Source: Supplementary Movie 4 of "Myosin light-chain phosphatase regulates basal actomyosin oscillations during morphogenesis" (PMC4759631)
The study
The authors use live imaging of Drosophila ovarian follicle cells, the epithelial monolayer surrounding the germline in each egg chamber, together with mathematical modelling, to study how the actomyosin network on the basal side of these cells is controlled during egg chamber elongation, and what the myosin phosphatase subunit Flapwing does in it.

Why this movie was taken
It is part of the description of control cells, with no mutant clones and no drug. A live stage 10 egg chamber, dissected and cultured in medium, expresses Lifeact-GFP (green, labels F-actin) and Sqh-mCherry (red, labels the myosin-II regulatory light chain); overlap looks yellow to orange. Single panel, both channels merged, focused on the basal surface of the follicle cells. By the general methods, confocal stacks of 11-12 slices (0.42 µm apart) were taken every 30 s, with maximum projections used for quantification; neither the interval nor projection is stated for this file. No clock or scale bar is visible in the frames supplied.

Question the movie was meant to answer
How do the basal levels of F-actin and myosin behave over time in individual follicle cells, and how do the two signals compare?

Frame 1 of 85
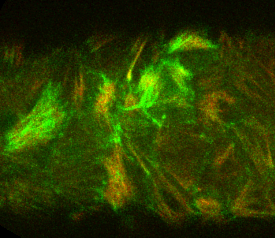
The follicle cells form an epithelial monolayer around the germline, each pressing its basal face against a stiff basement membrane. There, actin filaments bundle into stress fibres anchored through integrin adhesions, and myosin-II pulls on them. From other work, Rho kinase promotes phosphorylation of the regulatory light chain Sqh and the Flapwing-containing phosphatase removes it. Basal myosin in stage 9-10 cells rises and falls over minutes, and the fibres, lying mostly across the long axis, are thought to restrain widening so that the growing egg chamber elongates. This control movie asks how that cycle runs in each unperturbed cell, and whether F-actin follows myosin.

At this moment the cells are in unlike states. One cell carries a broad fan of parallel bundles rich in Lifeact with modest Sqh, while others hold compact patches where Sqh is strong relative to F-actin, and many neighbours have only faint, thin fibres. Some bundles end in Lifeact-rich tips that carry little Sqh, possibly near adhesion sites. The patchwork fits cells cycling out of phase, but one frame cannot separate that from stable differences between cells, uneven reporter expression, or basal surfaces curving out of focus.

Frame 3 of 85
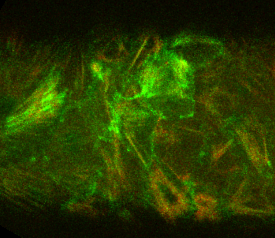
Neighbouring follicle cells are moving through their contractile cycles in opposite directions, which weakens the earlier alternative of stable differences or uneven reporter expression. Two Sqh-rich patches in the central cells shrink steadily: the upper breaks down to a small spot and a thin strand, the lower to a few separate fibres. Lifeact declines with Sqh in the lower patch, so bundles are probably losing filaments as well as motors. Along the egg chamber's upper edge, Sqh fades more than Lifeact and leaves an F-actin arc; the egg chamber is also rolling slowly toward that edge, so part of this loss may come from the basal surface curving away. Meanwhile, bundles outlining a triangular area near the lower edge gain Sqh. Loss would fit phosphatase activity locally outweighing Rho kinase, and gain the reverse, but neither activity is visible here.

The Lifeact-rich fan persists while narrowing. Opposite changes argue against bleaching or a uniform focus shift, though local tilting of the basal surface could still contribute.

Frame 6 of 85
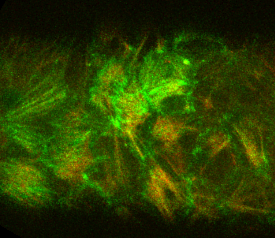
Several follicle cells are now assembling basal actomyosin while the fan-bearing cell takes its apart, so activity is passing between neighbours rather than being fixed in particular cells. The fan that earlier looked persistent loses both Lifeact and Sqh step by step, leaving a few thin bundles, as expected if motors leave and unsupported filaments disassemble. Below it, a nearly bare basal region gains a small patch that grows in every frame, followed by another patch in the lower corner cell. Lifeact and Sqh rise together with no lag I can resolve here, but Sqh is concentrated in the interior while Lifeact-rich strands flank it, so actin is not simply copying myosin.

The largest new patch fills the cell just below and beside the Lifeact-rich cell, and a Sqh-rich one appears next to the once triangular bundles. Sqh also returns beside the remnant of the upper central patch, so that cell is cycling; the lower central patch is still down to thin fibres. Renewed Rho–Rho kinase activity probably drives assembly, although contraction could also gather existing filaments. The Lifeact-rich cell strengthens bundles along its lower margin while its upper patch shrinks, showing that regulation can also be local within a cell.

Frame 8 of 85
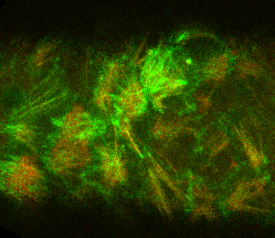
Contractile assembly is spreading to more follicle cells as others relax, so the cells are still out of phase. The lower central cell, reduced to thin fibres since frame 3, rebuilds in both signals into a dense patch, so it too is cycling. To its left, the elongated patch that began as a small spot reaches its full size. New Sqh-rich patches appear beyond the Lifeact-rich cell, faint one frame before they become obvious. The triangular bundles that gained Sqh earlier thin to a few fibres, and the compact patch below the Lifeact-rich cell holds for a frame, then drops sharply, so loss can be as abrupt as gain.

The two signals part company briefly in two cells. The Lifeact-rich cell refills its upper basal region with dense F-actin while Sqh there has barely begun to rise, so its earlier shrinkage was temporary. In the lower corner cell, Sqh keeps strengthening in the interior while Lifeact has already passed its peak and persists at the flanks. Actin assembly may therefore start and end slightly before myosin recruitment, although contraction could also pull Sqh inward along existing filaments.

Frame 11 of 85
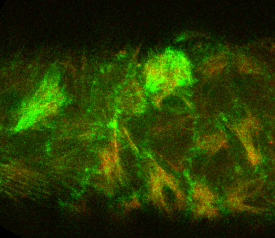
The fan-bearing cell re-enters assembly, showing that a single follicle cell can take its basal bundles apart and rebuild them. Its few thin fibres persist for one frame, then Lifeact fills in rapidly along the same oblique direction, and Sqh follows, fainter and mainly along one side. Remaining fibres and adhesions may template the new bundles.

Its neighbours relax in turn. The elongated Sqh-rich patch beside the corner cell loses its lower half first, then its upper half, which may be two cells or two ends of one. The corner cell's dense patch opens into fine parallel fibres, as expected if tension falls and the gathered network spreads. The lower central cell peaks later, near frame 10, and is already fading. Meanwhile, the forked bundles near the lower edge thicken again.

Lifeact tends to change slightly before Sqh: the Lifeact-rich cell gains strong interior Sqh as its F-actin finishes filling in, while the corner patch loses Lifeact before its Sqh core. Actin turnover may lead motor recruitment and loss in these cells, though a few frames cannot establish a fixed order.

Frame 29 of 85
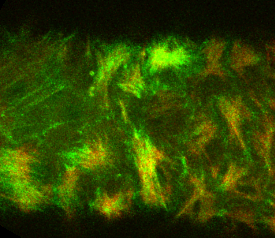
The follicle cells keep cycling out of phase, and each repeats at a fairly steady interval. The corner cell's dense patch dissolves into fine fibres, rebuilds to a Sqh peak near frame 19, dissolves, and is dense again at frame 29, following its peak at frame 8. Its cycle is therefore about ten or eleven frames, a little over five minutes if frames are 30 s apart. The fan-bearing cell rebuilds its oblique bundles at frame 23, about eleven frames after its last peak, and disperses them again; its Sqh is fainter than its Lifeact but rises and falls with it. The lower central cell returns about every nine frames.

Below the Lifeact-rich cell, one cell's patch swells and sends out a Sqh-rich tail, which then thins to a strand. Beside it, a nearly bare cell pulses twice, near frames 15 and 24. Its patches look rich in Sqh, yet Lifeact rises with or just ahead of Sqh, so actin is not following myosin. In other stage 9–10 cells, Rho kinase precedes each myosin pulse and the phosphatase follows it, each by about a minute (PMC5865161); such an oscillator could set these intervals.

The Lifeact-rich cell and the forked bundles near the lower edge never empty, although the fork narrows into a denser bundle. They fluctuate around a high baseline, perhaps because stable adhesions or slower filament turnover preserve their bundles.

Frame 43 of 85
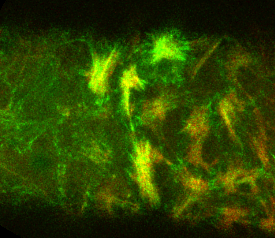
One side of the follicular epithelium is falling quiet while the rest keeps pulsing. The corner cell's third dense patch peaks near frame 30, opens into thin fibres by frame 34 and does not rebuild, although another pulse was due near frame 41. The fan-bearing cell makes one more, weaker pulse near frame 34 and then stays thin. A change in Rho kinase–phosphatase balance, or a tilt of the basal surface there, could explain this.

The lower central cell, beside the bundle that was once forked, keeps its interval of about nine frames with a short pulse: a loose Lifeact mesh spreads at frame 35, Sqh joins within two frames, then Lifeact fades first and both are nearly gone two frames later. Actin therefore leads in this cell, consistent with filaments providing the sites where motors load.

The Sqh-rich cell beside the tailed patch spreads into faint fibres and reassembles about nine frames apart, at frames 33 and 42, while a cell at the lower edge takes five to seven. Such different timings suggest each cell runs its own Rho kinase–phosphatase cycle. The formerly forked bundle, the tailed patch and the Lifeact-rich cell loosen and tighten without emptying, probably because lasting adhesions retain filaments between pulses.

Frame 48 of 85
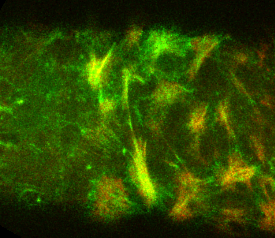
A follicle cell beside the formerly forked bundle runs a nearly complete contractile pulse in about five frames, roughly two and a half minutes if frames are 30 s apart. A Lifeact mesh fills its faint basal patch, Sqh strengthens at one side and then through the interior, and Lifeact fades first, leaving a Sqh-rich remnant that breaks into fine fibres. The same order as in the last short pulse supports actin leading here, probably by giving motors filaments to load on. A small patch remains toward the upper neighbour, perhaps where adhesions hold.

As that cell relaxes, its neighbour at the lower edge builds a broad patch, first flanked by Lifeact, then rich in Sqh. This may be coincidence rather than mechanical coupling.

The cell right of the tailed patch disperses and reassembles nearby, while a single bundle near the upper edge widens into a Sqh-rich wedge. The tailed patch loses its head but keeps its strand, and the formerly forked bundle tightens, consistent with lasting anchorage.

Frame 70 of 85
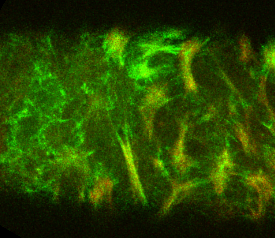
Basal contractility has nearly stopped on one side of the epithelium while the follicle cells elsewhere still pulse out of phase. Around the corner and fan-bearing cells, no broad Sqh patch forms until about frame 67, whereas Lifeact-rich strands and puncta multiply and by frame 70 outline a polygonal network, probably cortical actin or protrusions at cell borders. In other late-stage egg chambers, posterior cells lose their basal pulses while forming ruffles (PMC11001887); that resemblance is only a guess here, and a local focal shift could contribute.

At the border of this quiet area, the lower central cell pulses strongly around frames 53–57, Lifeact first, and shrinks to a Sqh-rich remnant near the forked bundle's upper end. A star-shaped patch arises at that place, peaks near frame 67 and largely disperses within about four frames, with a second closer to the lower edge. The broad lower-edge patch disappears and returns twice, smaller and Sqh-rich, with no clear Lifeact lead.

The Lifeact-rich cell extends F-actin from its upper band into a lower lobe, loses the lobe while the band compacts, then refills the lobe as the band loosens. Sqh is fainter but moves with F-actin between the two, so the whole contractile network switches within one cell. The forked bundle slims to a few fibres with splayed, Lifeact-rich tips, and the strand above it nearly vanishes, so that anchorage was not permanent.

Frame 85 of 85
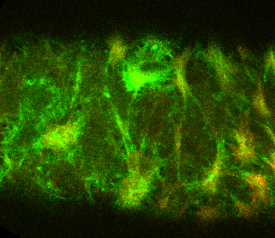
The follicle cells are still pulsing out of phase at the end of the movie, and even quiet regions can re-enter contraction. Where Lifeact had outlined a polygonal network, a cell builds a broad patch within two frames, and Sqh then fills its interior; the network was therefore not a lasting loss of basal contractility, and this basal surface is still within focus.

The Lifeact-rich cell fills its upper band and lower lobe together near frame 80, drops sharply in one frame, then rebuilds mainly the lobe. Sqh rises and falls with F-actin through the joint pulse, so motors are recruited there too, though the last rebuilding carries only faint Sqh. Below it, a Sqh-rich patch disperses, reassembles about eight frames after its last peak, and fades to fine fibres.

The formerly forked bundle fades, then activity passes along its axis: a Lifeact patch appears at its upper end and thins to a strand as a patch with both markers grows at the lower edge. This could be one cell or two neighbours. Across cells, F-actin and myosin pulse together, usually with Lifeact slightly ahead, while their absolute ratio and the timing of each cell vary.

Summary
The follicle cells pull on the basement membrane through basal actin bundles loaded with myosin-II. From other work, Rho kinase and the Flapwing phosphatase set Sqh phosphorylation in opposition, and the bundles are thought to restrain egg chamber widening. Here the cells repeatedly assemble and disperse this network, and Sqh in regions more than about one cell apart is uncorrelated. Many cells keep a steady interval: the lower central cell peaks at frames 10, 18, 27, 37, 46 and 55, a cell below the Lifeact-rich cell about every nine frames from frame 6 to 79, and the corner and fan-bearing cells every eleven. The formerly forked bundle pulses every six to nine frames over most of the movie, around a high baseline, and fades late. The corner cell stops after frame 30 and the fan-bearing cell after frame 34; their side of the tissue then stays nearly free of Sqh patches until about frame 67, and a new one fills at frames 83–85. If frames are 30 s apart, the movie covers about 42 minutes, a pulse lasts two to three minutes and the common nine-frame interval is about four and a half. Neither enzyme activity nor elongation was measured.

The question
Largely answered. Basal F-actin and myosin rise and fall together in individual cells: after slow trends are removed, the two signals correlate at about 0.8 across the tissue, with the same intervals and similar relative swings. Lifeact leads by about a quarter of a frame, roughly eight seconds at 30 s per frame, and by up to two-thirds of a frame in the corner cell; frames 6–8 and 43–48 show this best. The lag is shorter than the frame interval, so channel timing should be checked before it is given a cause. Absolute ratios differ: Sqh fills patch interiors while Lifeact dominates the flanks (frames 6 and 48), and the Lifeact-rich cell looks poor in Sqh although its Sqh pulses with its F-actin (frames 9–11 and 80). Unmarked cell borders, rolling of the egg chamber in the first 20 frames and curved edges limit single-cell amplitudes.

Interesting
First, one side of the tissue loses its Sqh pulses after about frame 34 while Lifeact strands and puncta increase, as the other side keeps pulsing. In other late-stage egg chambers, cells weaken their basal pulses while forming ruffles, then recover them (PMC11001887). I am confident of the quieting, less of the cause, since local tilt could contribute. A membrane marker, a full z-stack and knowledge of which end is posterior would test it.

Second, the Lifeact-rich cell alternates F-actin and Sqh together between its upper band and lower lobe around frames 58–72, yet fills both near frame 80. Regulation may act within subcellular domains. Confidence is moderate; a membrane marker and a Rho activity sensor would test it.

Third, some bundles end in Lifeact-rich tips (frame 1; the fork near frame 70), and thin strands can outlast patches. In other stage 9–10 cells, integrin and talin lie at both sides of the basal myosin fibres, and reducing either weakens the pulses (PMC5399299). Adhesions may therefore retain filaments and template later pulses. This is a guess; imaging tagged talin here would test whether pulses return to the same sites.

